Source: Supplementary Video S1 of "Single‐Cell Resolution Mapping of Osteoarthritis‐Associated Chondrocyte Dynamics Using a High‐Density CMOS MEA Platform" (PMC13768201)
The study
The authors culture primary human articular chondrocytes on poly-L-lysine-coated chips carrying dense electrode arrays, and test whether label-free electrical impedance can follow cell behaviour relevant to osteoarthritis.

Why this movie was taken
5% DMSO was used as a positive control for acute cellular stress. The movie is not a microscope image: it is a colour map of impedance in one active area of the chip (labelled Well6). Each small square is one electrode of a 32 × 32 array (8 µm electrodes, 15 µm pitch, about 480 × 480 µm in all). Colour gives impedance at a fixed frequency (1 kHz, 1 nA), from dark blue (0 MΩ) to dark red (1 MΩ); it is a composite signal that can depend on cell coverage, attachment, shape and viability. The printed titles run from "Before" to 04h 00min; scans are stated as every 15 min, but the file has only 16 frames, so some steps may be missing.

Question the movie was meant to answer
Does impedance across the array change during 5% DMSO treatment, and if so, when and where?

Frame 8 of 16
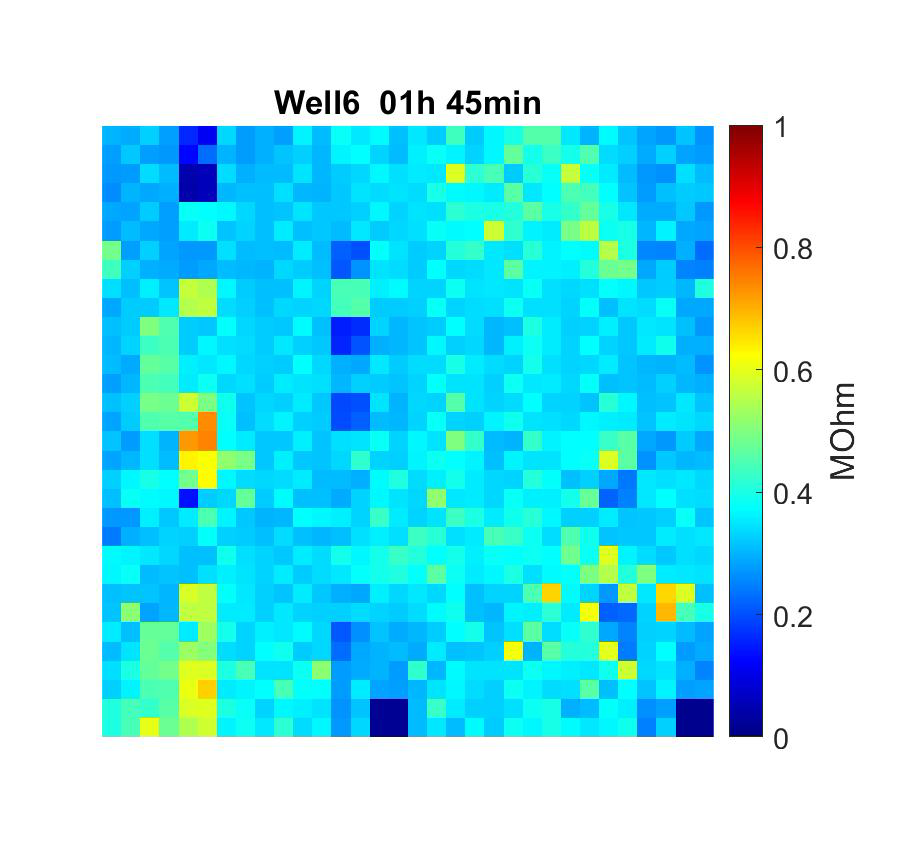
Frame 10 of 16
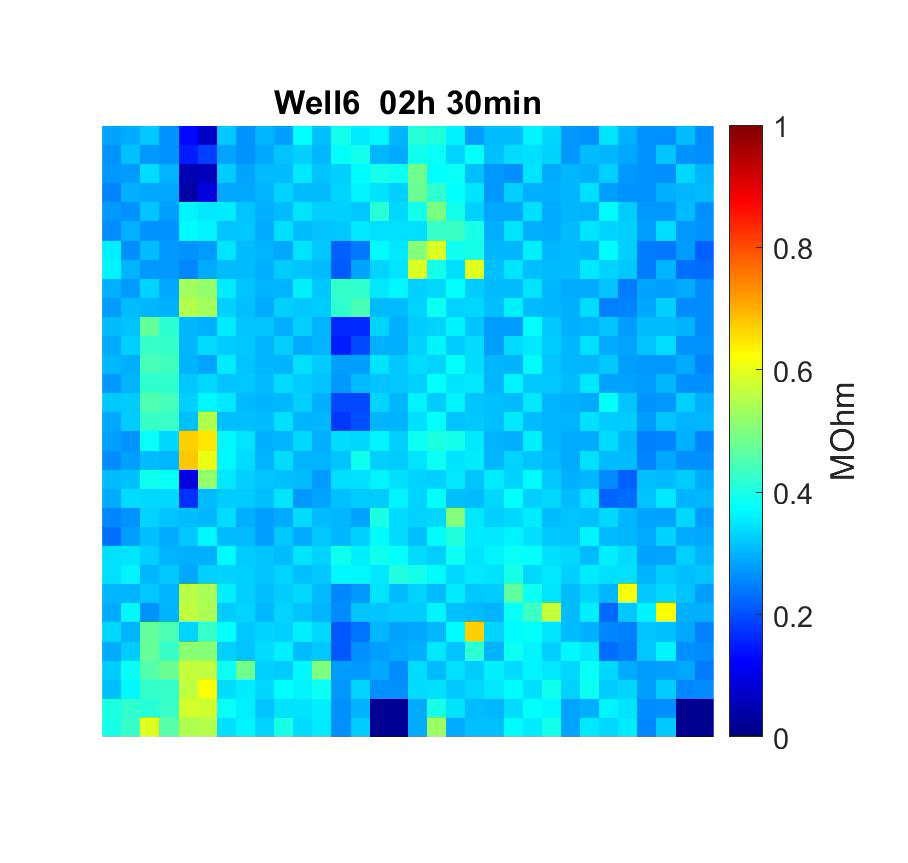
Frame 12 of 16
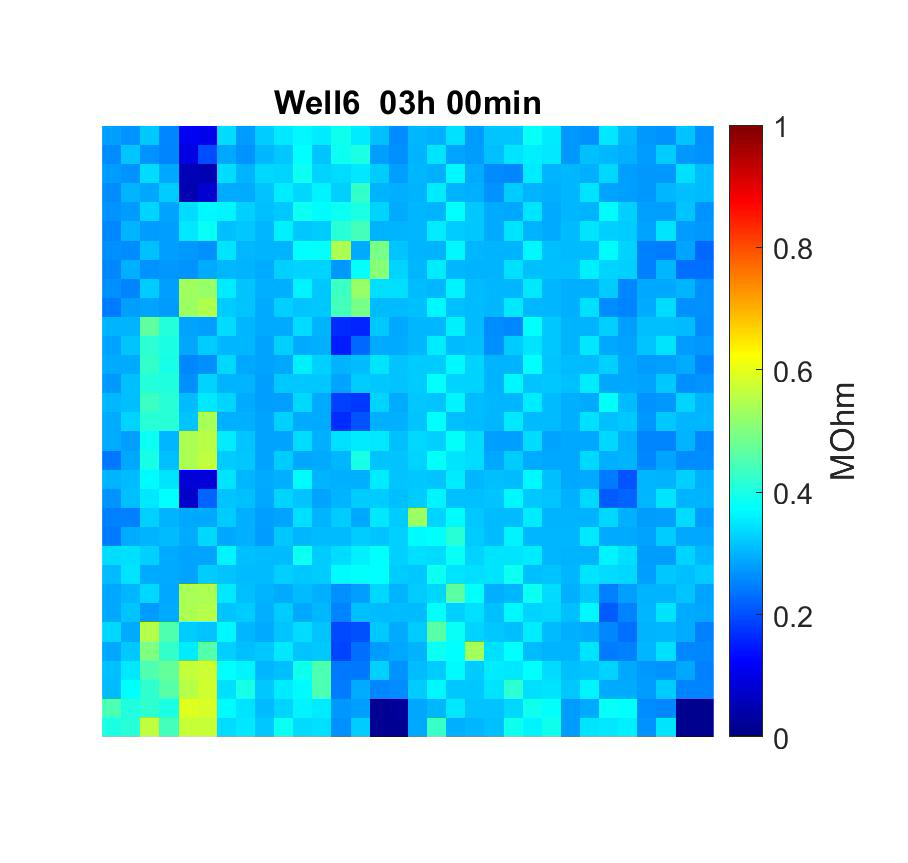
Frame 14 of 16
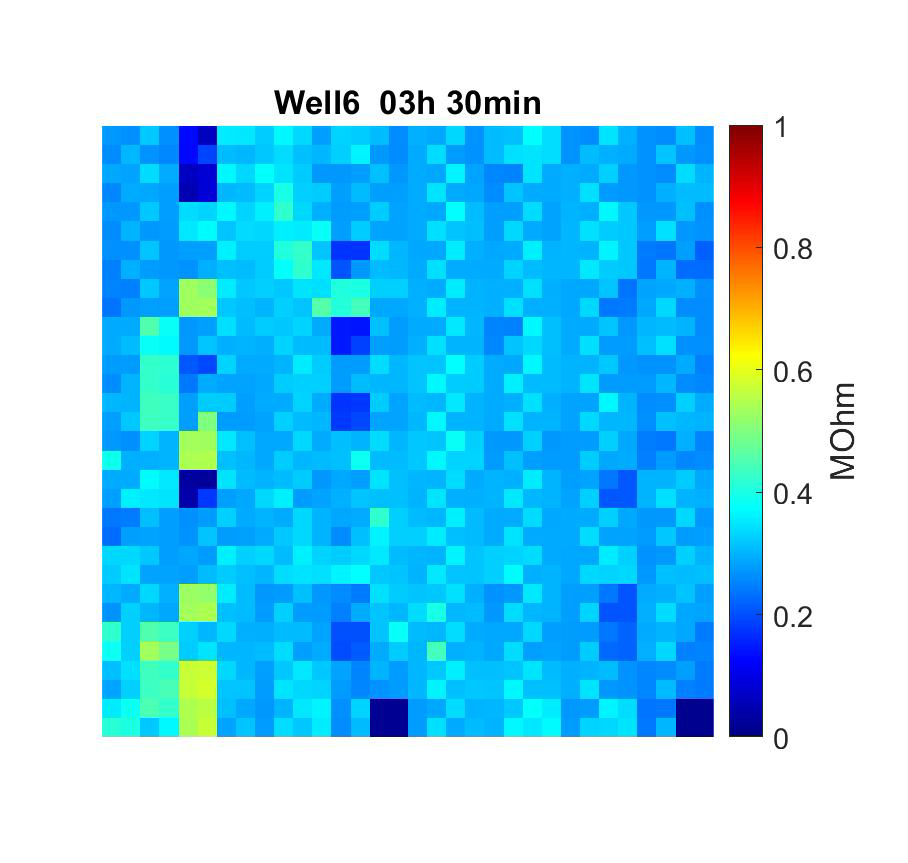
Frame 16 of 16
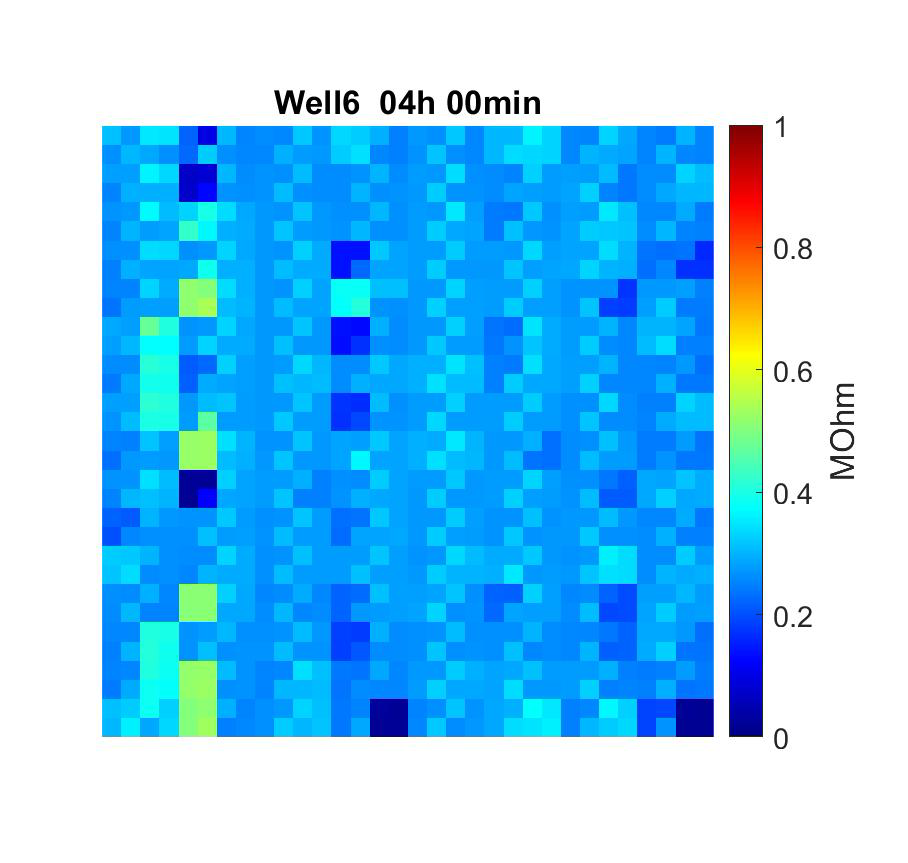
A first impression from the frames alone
The retreating margin tilts: its upper end moves about twice as fast as its lower part, as if the layer peels around a lower anchor. Seen: at 02h 30min the upper band, a mid-height site and a lower site lie within about 2–3 electrode columns of one another. By 03h 30min the upper band has moved about 7 columns left (roughly 100 µm), the mid-height site about 4 (60 µm) and the lower site about 2 (30 µm), so the line becomes clearly oblique. The notes report leftward motion but not this gradient along the front. Inference: a rigid sheet sliding, or uniform drift in flow, should move all sites about equally. A gradient fits peeling around stronger attachment toward the bottom, uneven contractility or flow shear. Caveat: the weak sites are matched between scans by proximity and may not be the same cells.

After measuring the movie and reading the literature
Upper cell edge leads; peeling pivot not supported
In one chip well of chondrocytes in DMSO, the upper patch of high-impedance sites retreats left about two hours before the lower patch starts to; in the hour the first reader chose, a twofold speed difference could not be firmly measured, and nothing shows a sheet peeling around a lower anchor.

The tests that would decide the mechanism could not be run: there are no cell images, adhesion stains or second well, and Figure S3 could not be opened. Everything below is from one well.

During four hours in 5% DMSO, impedance falls across the chip. I converted the colours to MΩ; frame means follow the published ones.

The first reader saw the edge tilt between 2h30 and 3h30, the top moving about twice as fast as the lower part. The top is right: about eight electrode columns, 120 µm, in an hour. The mid-height site moves four columns but is one or two electrodes. The lower motion depends on which sites are matched: two or four columns by single peaks, 8.5-9.5 by the patch's trailing edge. Row by row, the lower end is slower than every upper row in 3 of 5, 2 of 3 or 2 of 2 usable rows, with p of 0.08, 0.03 and 0.047, uncorrected; from 2h45 no difference is detected (p 0.10-0.76). Centroids and high thresholds favour a slower lower end; another window shows none. A modest lag is possible; a firm twofold gradient is not shown.

The clear difference comes earlier. From 0 to 2 h, all 8 upper rows retreat, and 6 or 7 of 7 lower rows are slower than the slowest of them, in nine settings (p 0.0002-0.004). Row 28 is the exception. Without any edge fitting, 41 of 52 raised upper electrodes had cleared by 2 h against 19 of 58 lower ones. The same method therefore finds a gradient when one is plain.

Peeling around a lower anchor is not supported. Tilt within the upper band does not grow; between the patches only 0-4 electrodes per frame stand out in frames 10-14; and 24 of 27 raised middle electrodes cleared by 2 h, so clearing does not follow height. A faint middle step leaves a dim connecting layer possible. I infer two patches letting go at different times; why is untested. A connected layer with uneven adhesion remains open. Readout artefact is unlikely for the upper motion, but half-array offsets, a missing 2h15 scan and tiny sites make the 7:4:2 ratio unreliable.

The authors already describe a wave from top right to bottom left, which implies that the top clears first. Only the measured delay is added. Edge-started sheet peeling is known in fibroblasts. Interest is low.

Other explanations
(1) Peeling of one connected layer around a lower anchor (about 12%). For: lower end delayed; centroid speeds graded; dim middle step. Against: 24/27 raised electrodes in rows 9-18 had cleared by 2 h, so clearing is not ordered by height; tilt inside the upper band does not grow; the 'anchor' moves later and clears. With frame 16 as reference 5 upper and 0 lower electrodes remain at 3h45, but with the mean of frames 15-16 none remain anywhere, so that point is weak. 
(2) Connected layer with uneven adhesion or contractility, no pivot (about 22%). For: different onset times. Against: connection not shown. Not separable without images. 
(3) Flow, handling or drifting rounded cells (about 6%). For: both patches go left. Against: lower patch nearly still for 2 h; ordered upper band. Flow history not given. 
(4) Readout or matching artefact for the motion itself (about 5%); likely for the exact 7:4:2 ratio. For: half-array offset steps, missing 2h15 scan, sites one or two electrodes wide. Against: upper speed holds over three baselines and five thresholds.

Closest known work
Nearest: PMC13768201, the source (passages opened; legend): the same movie and the same top-right to bottom-left wave. Left as new: only the measured delay of the lower patch. 
PMC13274700 (opened): dense fibroblast sheets peel from the edges of poly-D-lysine-treated PDMS; edge-started detachment, but other cells, substrate and trigger, seen optically. 
PMC10165398 (opened): partial adhesion loss drives actomyosin rounding and detachment in HeLa cells; possible cell-level mechanism, no front. 
PMC11128629 (opened): CMOS adhesion-noise maps show covered area shrinking under drug; no moving front in the passages read. 
PMC9318029 (not opened, search opening only): DMSO above 5% induces cell-death markers in synoviocytes; no spatial data.

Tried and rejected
Edge over all columns: contaminated late by stragglers and static electrodes at columns 27-31, so columns were capped; early results were rerun with caps of 26 and 27. Patch cross-correlation: mostly locked on the static pattern (shift 0) before 2h30; later -2 per scan for upper and ambiguous 0 or -2 below. Electrode parity: no strong single-parity bias. Middle-row profiles: a diffuse step too weak to fit. My earlier statement that most of the offset was gained by 2h45: withdrawn, bootstrap intervals include zero. My earlier statement that upper sites outlast lower ones: depends on the reference frame. Figure S3 could not be opened.

